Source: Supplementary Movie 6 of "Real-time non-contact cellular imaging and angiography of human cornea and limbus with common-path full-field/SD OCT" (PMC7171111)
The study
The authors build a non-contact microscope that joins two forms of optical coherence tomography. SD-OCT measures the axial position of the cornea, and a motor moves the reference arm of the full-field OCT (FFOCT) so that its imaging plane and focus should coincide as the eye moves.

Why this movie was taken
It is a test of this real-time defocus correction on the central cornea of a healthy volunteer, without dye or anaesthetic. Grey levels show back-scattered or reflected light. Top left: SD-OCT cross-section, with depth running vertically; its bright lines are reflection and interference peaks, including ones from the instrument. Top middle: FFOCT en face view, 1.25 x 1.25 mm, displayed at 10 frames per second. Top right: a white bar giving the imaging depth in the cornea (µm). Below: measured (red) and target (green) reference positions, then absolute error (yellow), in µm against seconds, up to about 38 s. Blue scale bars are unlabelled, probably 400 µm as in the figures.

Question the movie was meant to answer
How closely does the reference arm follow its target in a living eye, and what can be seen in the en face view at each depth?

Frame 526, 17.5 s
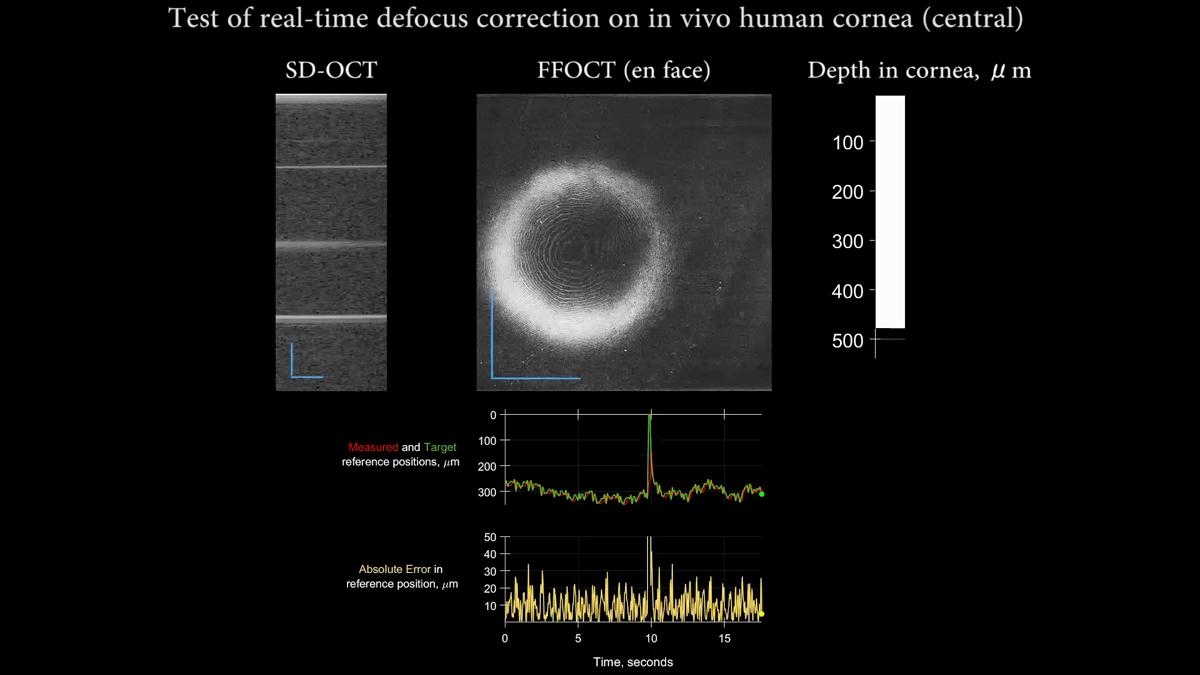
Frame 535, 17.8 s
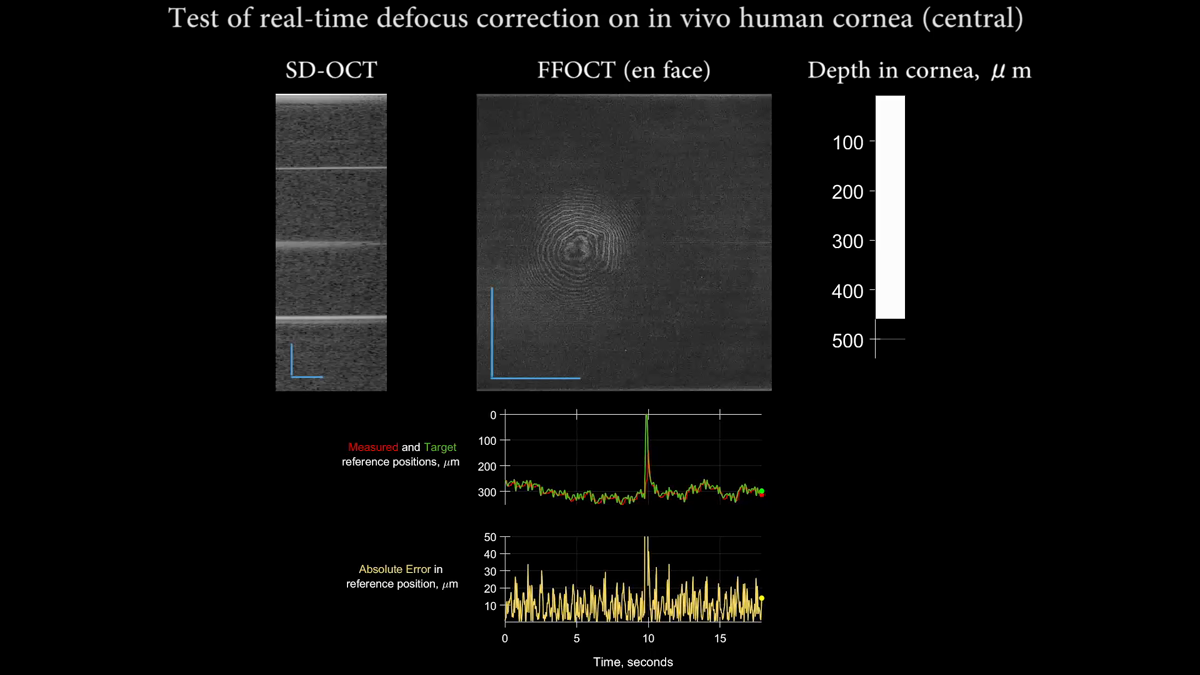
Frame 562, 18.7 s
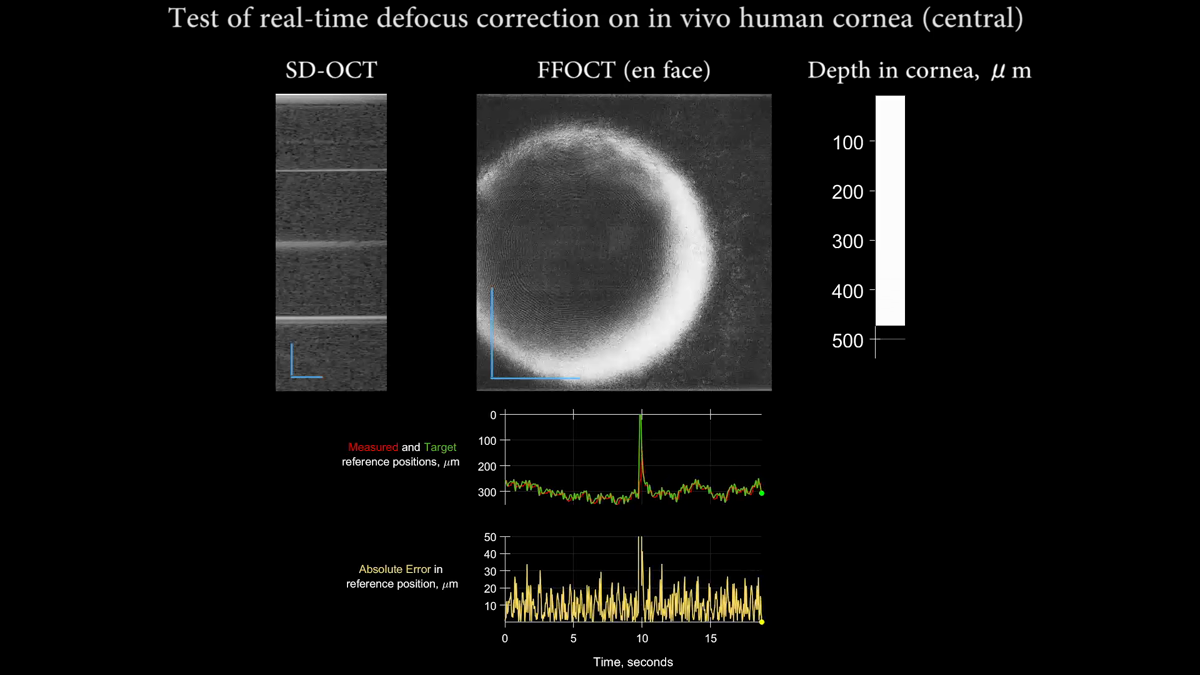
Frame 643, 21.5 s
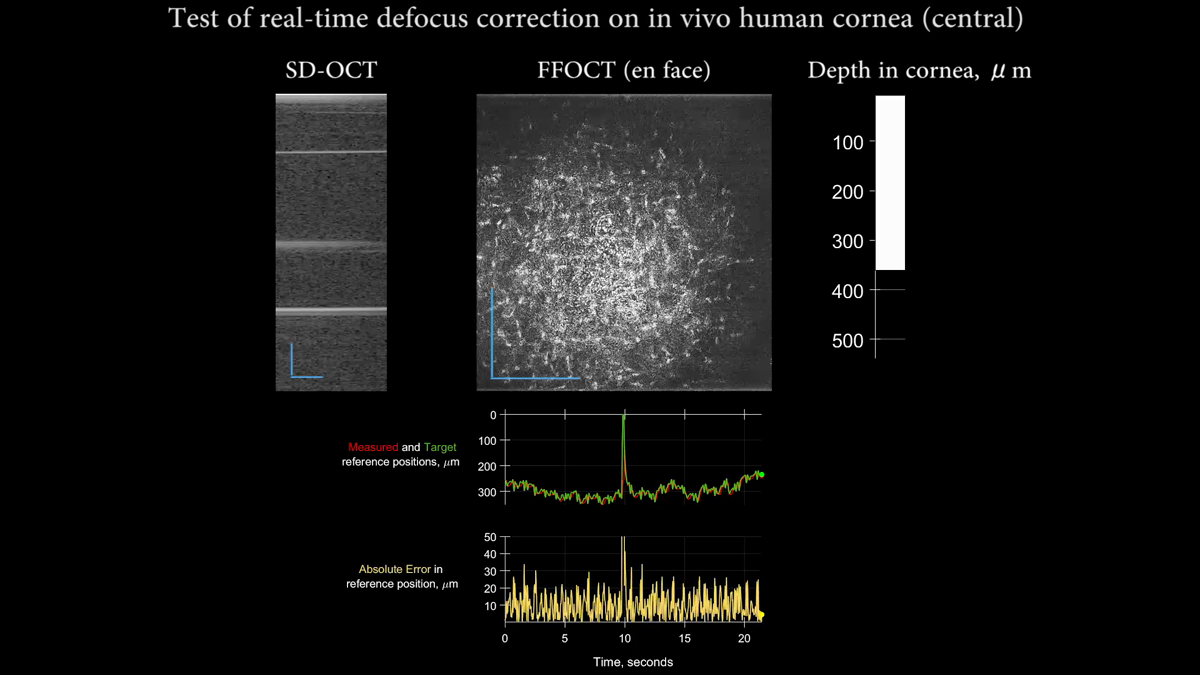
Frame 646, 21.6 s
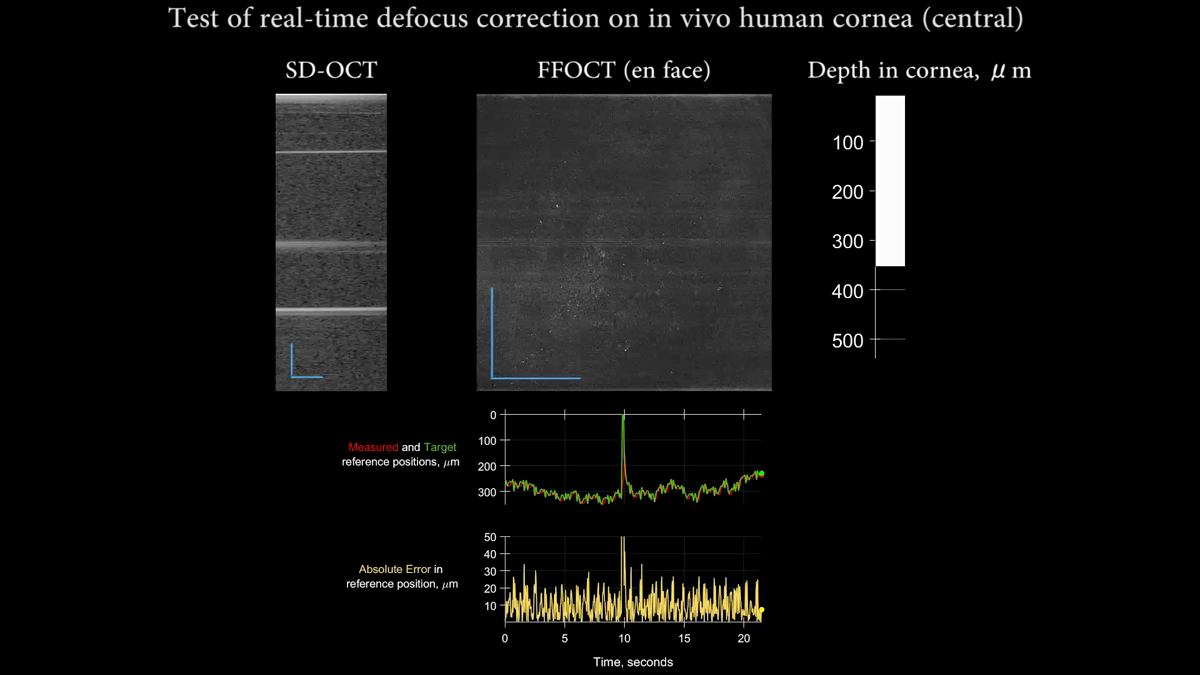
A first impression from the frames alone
Keratocyte networks flash at near-pulse intervals, as if the cardiac cycle gates their visibility. Seen: networks appear near 19.6-19.9, 20.5, 21.4-21.5, 22.1-22.2 s and sparsely at 22.9 s, so intervals are about 0.7-0.9 s, with near-empty fields between. The target oscillates at about 1.1 Hz (period about 0.9 s), and cells vanish even with error of a few µm. Inference: cells show only when axial velocity is briefly near zero, or when phase shift between paired exposures is favourable, at a turning point of pulse-driven motion. That would explain why error does not predict visibility better than the notes' general appeal to washout. Later flashes (24.3, 25.7, 34.5, 35.1, 35.9 s) are less regular, so this is a hypothesis from few events.

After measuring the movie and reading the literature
Cornea cells flicker, but not once per heartbeat
Cells in the living human cornea do flicker in and out of view, but in the stretch pointed out they are visible in 17 of 27 images rather than once per heartbeat, and the authors already describe motion-induced signal loss of this kind.

The first reader saw keratocyte networks appear at what looked like one flash per heartbeat, and proposed that the pulse gates their visibility. The flicker is real; the beat-like spacing is not.

What could not be tested comes first. No pulse and no millisecond axial velocity were recorded, so the mechanism cannot be proved here. My substitute, smoothed target speed, did not predict contrast in the window or in the stroma, and in the motor-driven ex vivo control contrast was slightly higher, not lower, in the faster half. That speaks neither for gating by slow moments nor directly for washout.

Scoring every image, cells stand above twice the floor in 17 of 27 images from 19.5 to 23.1 s. Only 1 of 9 intervals between contrast peaks is 0.7-0.9 s; most are 0.27 or 0.53 s. The images themselves show networks in most fields up to frame 643, then a sparser stretch. The apparent rhythm probably came from seeing only some images (inference).

A rhythm near 1.14 Hz with harmonics is in the target trace, as the authors report. In the window contrast is not locked to it (p=0.27; p=0.16). With 27 images the test would have caught phase explaining 39% of variance in 98% of trials, but 20% in only 60%. Strong gating is excluded; weaker gating is not.

Pooled stroma of this movie does show a weak association (136 images, p=0.001-0.003, 8% of variance), and several sub-segments reach p<0.05. Yet the preferred phase in the claimed window is nearly opposite, and 0 of 3 other in vivo movies are significant, with power too limited to rule out a weak effect. I treat it as exploratory.

Flicker itself is general to these movies: more than twofold change in 57 of 124, 62 of 119, 45 of 94 and 79 of 173 consecutive pairs in Movies 6-9. Ex vivo contrast is locked to the motor cycle (p=0.008), so the method can find locking, though depth or error may cause it there.

The likeliest account is the authors' own: each image is a difference of two exposures within 3.5 ms, and about 0.1 mm/s of extra motion abolishes the signal. They report washout in Movies 6-9, blame rapid Z-motion and vibration, and show a full and a weakened image of one layer. What remains new is a test against pulse phase, and it is mainly negative.

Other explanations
(1) Strong cardiac gating, as proposed (about 3%). In the window R=0.23, p=0.27 (whole field) and R=0.30, p=0.16 (centre); contrast power near 1.1 Hz p=0.16, top peak 2.5 Hz. Power in this 27-image window: 0.98 if phase explained 39% of variance, 1.00 at 50%, but only 0.60 at 20% and 0.23 at 8%. So strong gating is excluded there, moderate or weak gating is not.
(2) Weak pulse bias (about 15%). For, all in Movie 6: stroma R=0.23-0.245, p=0.001-0.003, 8% of variance, edge control p=0.33; whole-field p=0.018, 0.006 for 11-36 s and 0.014 for 0-36 s; segments 8-16 s p=0.023, 24-32 s p=0.015 and, central region, 0-9.5 s p=0.017, 10.5-19.5 s p=0.047, 23.1-30 s p=0.007; 1.15 Hz is the top contrast peak for 11-36 s, p=0.018; contrast vs displacement rho=-0.16, p=0.01. Against: uncorrected among many tests; mid-posterior stroma p=0.074; preferred phase about 160 deg overall but about 5 deg in the claimed window; stroma p=0.44 after 18.8 s at depth >150 um, deep >430 um p=0.72; Movies 7-9 not significant. Power there for injected amplitude 0.3 was 0.78, 0.56, 0.89, so a weak effect could be missed. Near-misses: Movie 7 first 9.5 s p=0.05-0.06 (before de-duplication), Movie 8 mid-posterior depth p=0.06.
(3) Depth shift or mismatch between focus and coherence planes (about 10% as main cause). Against: rho values above; window errors are within +/-35 um depth of focus. For: Movie 8 contrast-error rho=0.30 (n=63); ex vivo contrast locks to motor phase (p=0.008 at 1.1 Hz, 0.012 at 0.34 Hz), where depth or error cycles too.
(4) Bench vibration: source reports washout in a static sample; share not measurable.
(5) Display: each image is held for several movie frames; this explains steps, not the change between images.

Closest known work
Nearest: PMC7171111 (source, opened): same movies, washout by rapid Z-motion, 1.1 Hz motion. Left over: only that visibility was not tested against pulse phase, and here that test is null in the claimed window. PMC9320321 (opened, passages): retinal axial speeds 941-988 um/s assumed systolic, harmful to SD-OCT and FFOCT; retina, and no contrast by pulse phase in the passages read. PMC12684057 (opened, passages): pulsatile nanometre motion in mouse cornea by phase-sensitive OCT; measures motion, not cell visibility. PMC7747746 and PMC7199791: abstract openings only.

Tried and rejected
Circular-shift nulls: a shift leaves coupling to a nearly periodic phase intact, so permutation was preferred (shift p was 0.65, 0.58, 0.42, 0.06 for the four ranges). Lagged |velocity|: one lag pair reached rho 0.44-0.46 in the 33-image window, not in the longer ones. First Movie 7 phase test counted some images twice; repeated at >=4-frame spacing, n=135, R=0.12, p=0.25. Dot tracking failed at first, then missed 1 green and 79 red values. Ex vivo dots were missed in 156 and 105 of 375 frames, so that control is weak. A first memory failure gave no data.

